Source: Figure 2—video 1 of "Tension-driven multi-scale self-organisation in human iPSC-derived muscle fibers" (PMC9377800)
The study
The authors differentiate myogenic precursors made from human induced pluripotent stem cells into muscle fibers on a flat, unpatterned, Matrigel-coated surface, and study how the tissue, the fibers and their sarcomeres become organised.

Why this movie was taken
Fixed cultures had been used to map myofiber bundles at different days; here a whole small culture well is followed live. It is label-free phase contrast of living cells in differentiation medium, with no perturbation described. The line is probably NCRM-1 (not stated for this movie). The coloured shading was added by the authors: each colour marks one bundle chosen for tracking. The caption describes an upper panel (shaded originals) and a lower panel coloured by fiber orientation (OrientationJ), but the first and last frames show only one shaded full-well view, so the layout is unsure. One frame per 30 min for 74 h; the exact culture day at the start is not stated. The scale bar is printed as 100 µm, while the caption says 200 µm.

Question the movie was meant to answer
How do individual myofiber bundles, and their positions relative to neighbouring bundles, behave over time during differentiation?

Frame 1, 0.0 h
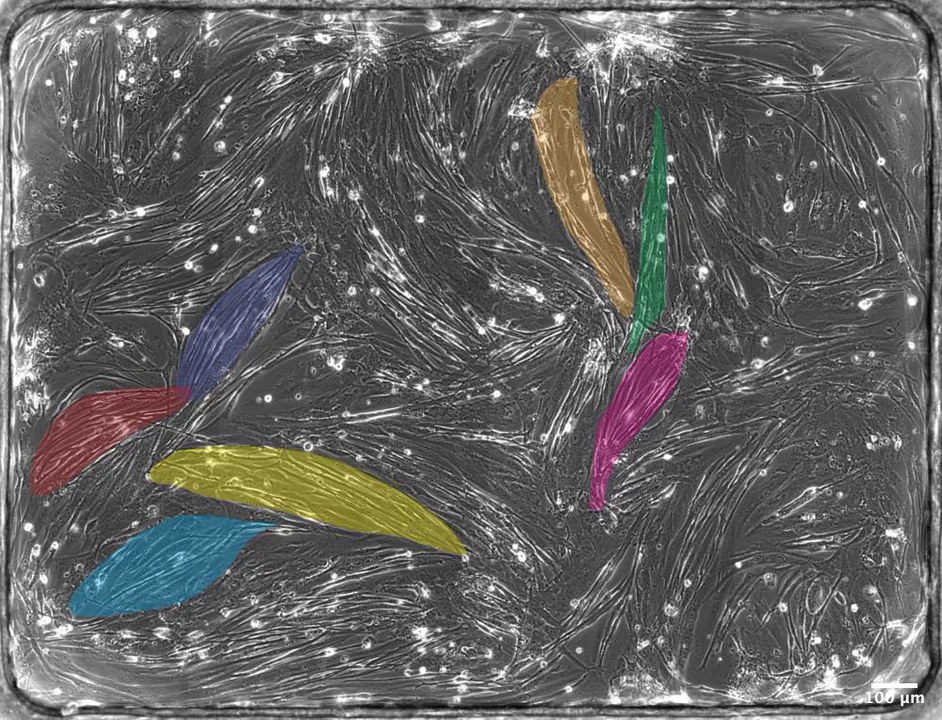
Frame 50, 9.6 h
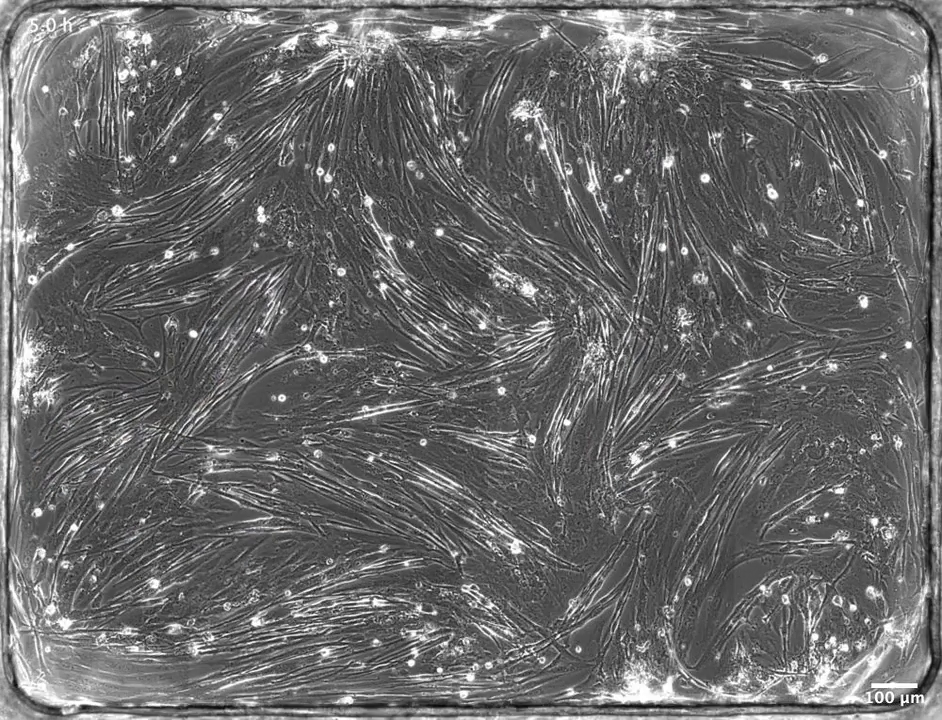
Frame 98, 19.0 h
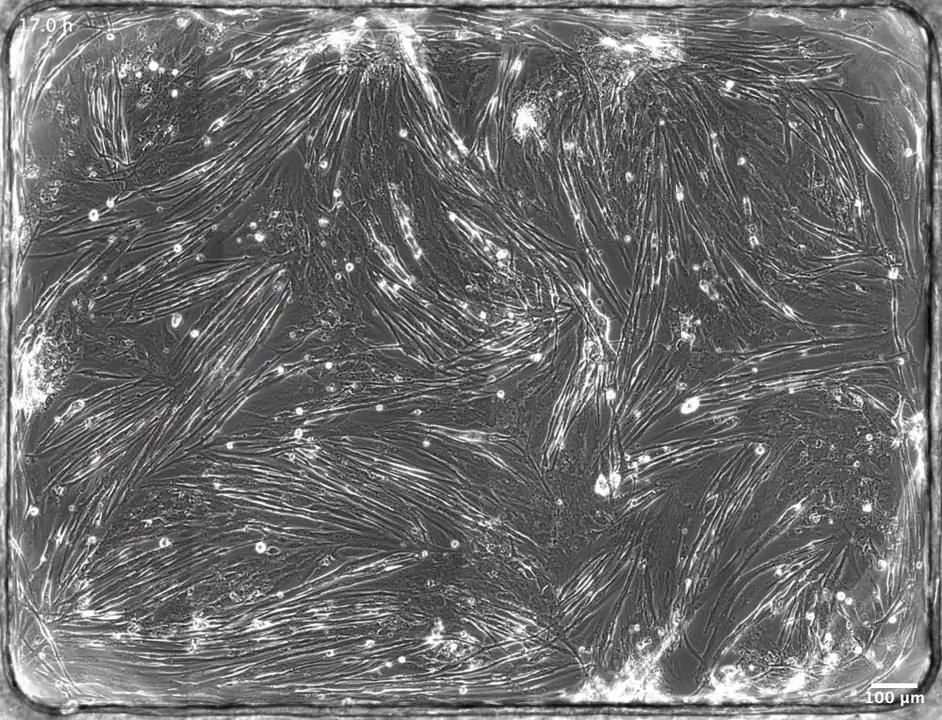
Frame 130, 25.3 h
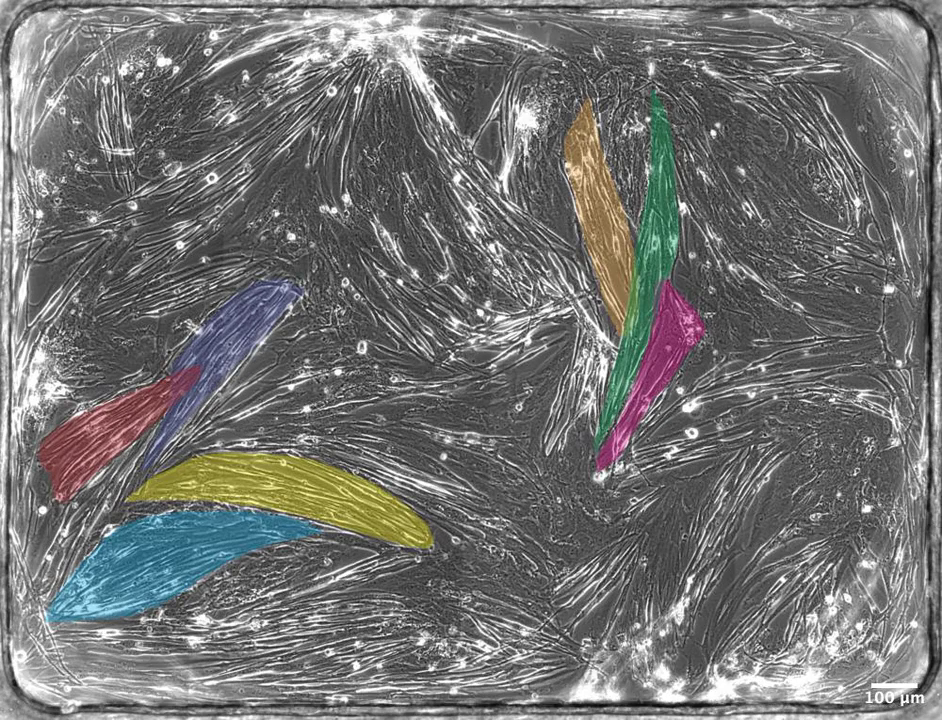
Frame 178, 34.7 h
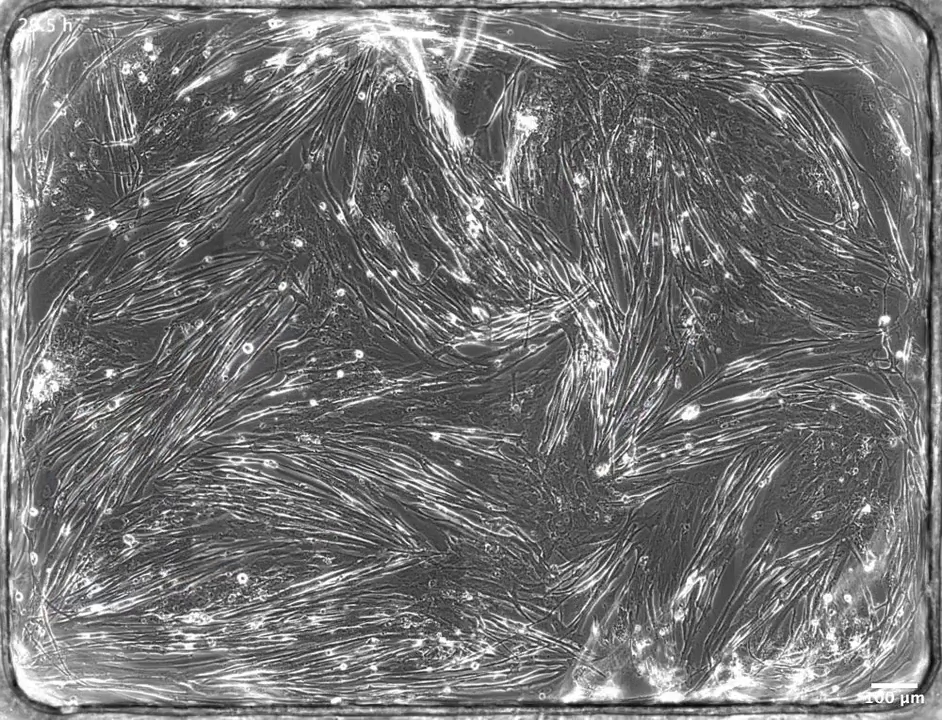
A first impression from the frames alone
Neighbouring bundles interpenetrate until each fills nearly the whole span they first shared end to end. In all three tracked groups the outer ends of the combined pair stay roughly in place, while each partner's inner tip advances along the other until the two nearly share both ends. The left pair starts tip to tip and ends almost co-terminal over about the original combined span. The middle and right-hand central bundles do the same, and the arched and lower bundles do so less completely. Rigid sliding would keep each length and shorten the combined span. Doubled lengths within a nearly constant span instead suggest inner tips growing or interleaving between two outer anchorages, with growth ending at the partner's anchorage. That would be a simple length-matching rule. The notes report lengthening but not this span conservation. The estimate is by eye from the authors' outlines, and some outer ends drift modestly.

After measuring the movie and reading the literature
Merging muscle bundles: outlines lengthen, fibers not tracked
In two of four neighbouring pairs of muscle-fiber bundles in one culture well, the drawn outlines came to share nearly the same two ends over about the original combined length, but single fibers could not be followed and much newly outlined ground already held fibers running that way, so a rule that growth stops at the partner's anchorage is not shown.

Small bundles of young human muscle fibers merge into longer ones over about three days. The first reader saw neighbours that begin end to end and finish side by side over the same stretch, and proposed that each grows until it meets its partner's anchorage. The decisive test, following single fiber tips or cutting an anchorage, cannot be done with this movie.

The drawn outlines bear out the description in two of four pairings. The left pair doubles (172 to 346 and 176 to 369 px), overlap reaches 93%, and the combined span ends 4% longer, though it dips 11% midway. Magenta-green reaches 91% overlap with a span 9% shorter. Cyan-yellow does not keep its span (+16%), and orange shortens and shifts. In the three lengthening pairs the outer ends did move less (9-51 px) than the inner ends (96-214 px), as the first reader said.

But outlines are not tracked fibers. They are drawn at only four moments, so I measured fiber direction in the raw frames. In five of seven outlines, half or more of the ground nobody had outlined at the start already held fibers running the final way: blue 75%, yellow 68%, green 67%, magenta 61%, cyan 50%, against chance medians of 10-14%. In the first raw frame fibers already pass beyond blue's drawn tip. Part of the apparent tip advance is thus consistent with including fibers already present, which the first reader named as a refuting result. Direction alone cannot prove they are the same fibers.

Two outlines speak against this as the whole story. Orange's new ground was 27% aligned and red's only 4%; red's rose to 90% by 35 h as the bundle turned, so fibers there moved or grew in. Red's label may also have changed fibers: 89% of its well-tracked points end inside the final blue outline. That is one of seven; the others keep 56-99% of their starting material. Flow-carried material never doubled in length, but flow cannot see tip growth.

Elongation surely contributes: mean fiber length roughly triples from day 3 to day 7, so bundle doubling needs no special stopping rule. The paper also calls the foci dynamic before day 7, whereas the rule needs fixed ones.

The source paper already reports a bundle extending along its neighbour and merging to shared foci, from this movie, with the same views in a supplement. Only the span measurement is additional, from two of four pairings in one well. The length-matching rule is untested and, on this evidence, unsupported.

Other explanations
1. Inner tips grow along the partner and stop at its anchorage (the first reader's rule). For: 2 of 4 pairings, overlap 0.91-0.93; outer ends moved 9-51 px against 96-214 px for inner ends in three pairs. Against: cyan-yellow span +16%; red-blue span dips 11% at 24.5 h; orange shortens; aligned fibers already present in 5 of 7. The stop itself is untested. About 12%.

2. Rigid sliding. For: orange (240 to 216 px, outer end moves 82 px). Against: the six other outlines lengthen. About 3% overall, 1 of 7 outlines.

3. Redrawing only, no biological change. For: red's possible label change. Against: red's new ground goes from 4% to 90% aligned, and six of seven outlines keep most of their starting material. About 7%.

4. The well wall pins the outer ends. For: the cleanest pair, red-blue, lies by the left wall. Against: magenta-green is interior. Not tested. About 8%.

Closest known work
PMC9377800 (source, opened; nearest): the same elongation along a neighbour and shared foci, from this movie. What is left as new is only the span measurement (2 of 4 pairings within 10% with near-full overlap) and the untested stopping rule.
PMC13594122 (opened, passages): primary myoblasts as an evolving active nematic; order rises as myotubes grow and fusion is biased to stable +1/2 defects. No paired bundle ends in the passages read.
PMC11417883 (review, opened, passages): myotube tips extend in two directions to tendon cells; growth to an attachment, but tendon and in embryos.
PMC5752197 (opened, passages): mouse fiber length depends on the myoblast pool through Abl2; a different control.
PMC6127725 (abstract in search only): integrin attachment lowers filopodia at Drosophila myotube tips.
PMC11141631 (abstract in search only): long-range C2C12 myotube alignment by stiffness anisotropy.

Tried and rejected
PCA lengths of whole colour masks were wrong for magenta at 24.5 h, because the red-blue overlap has the same hue; replaced in a check. Optical flow was rejected as a test of tip growth because it cannot see new material. The backward trace of the final red outline was too poor to assign an origin (32% of points returned within 6 px; of those 15% from red, 18% from blue). Slice kymographs were read by eye only. Conversion to micrometres was dropped: the movie prints 100 µm and its caption 200 µm. Searches turned up no paper on span conservation in merging bundles; they match only titles and abstracts. Not run: the random-placement null for orange, and a wall-against-interior comparison.

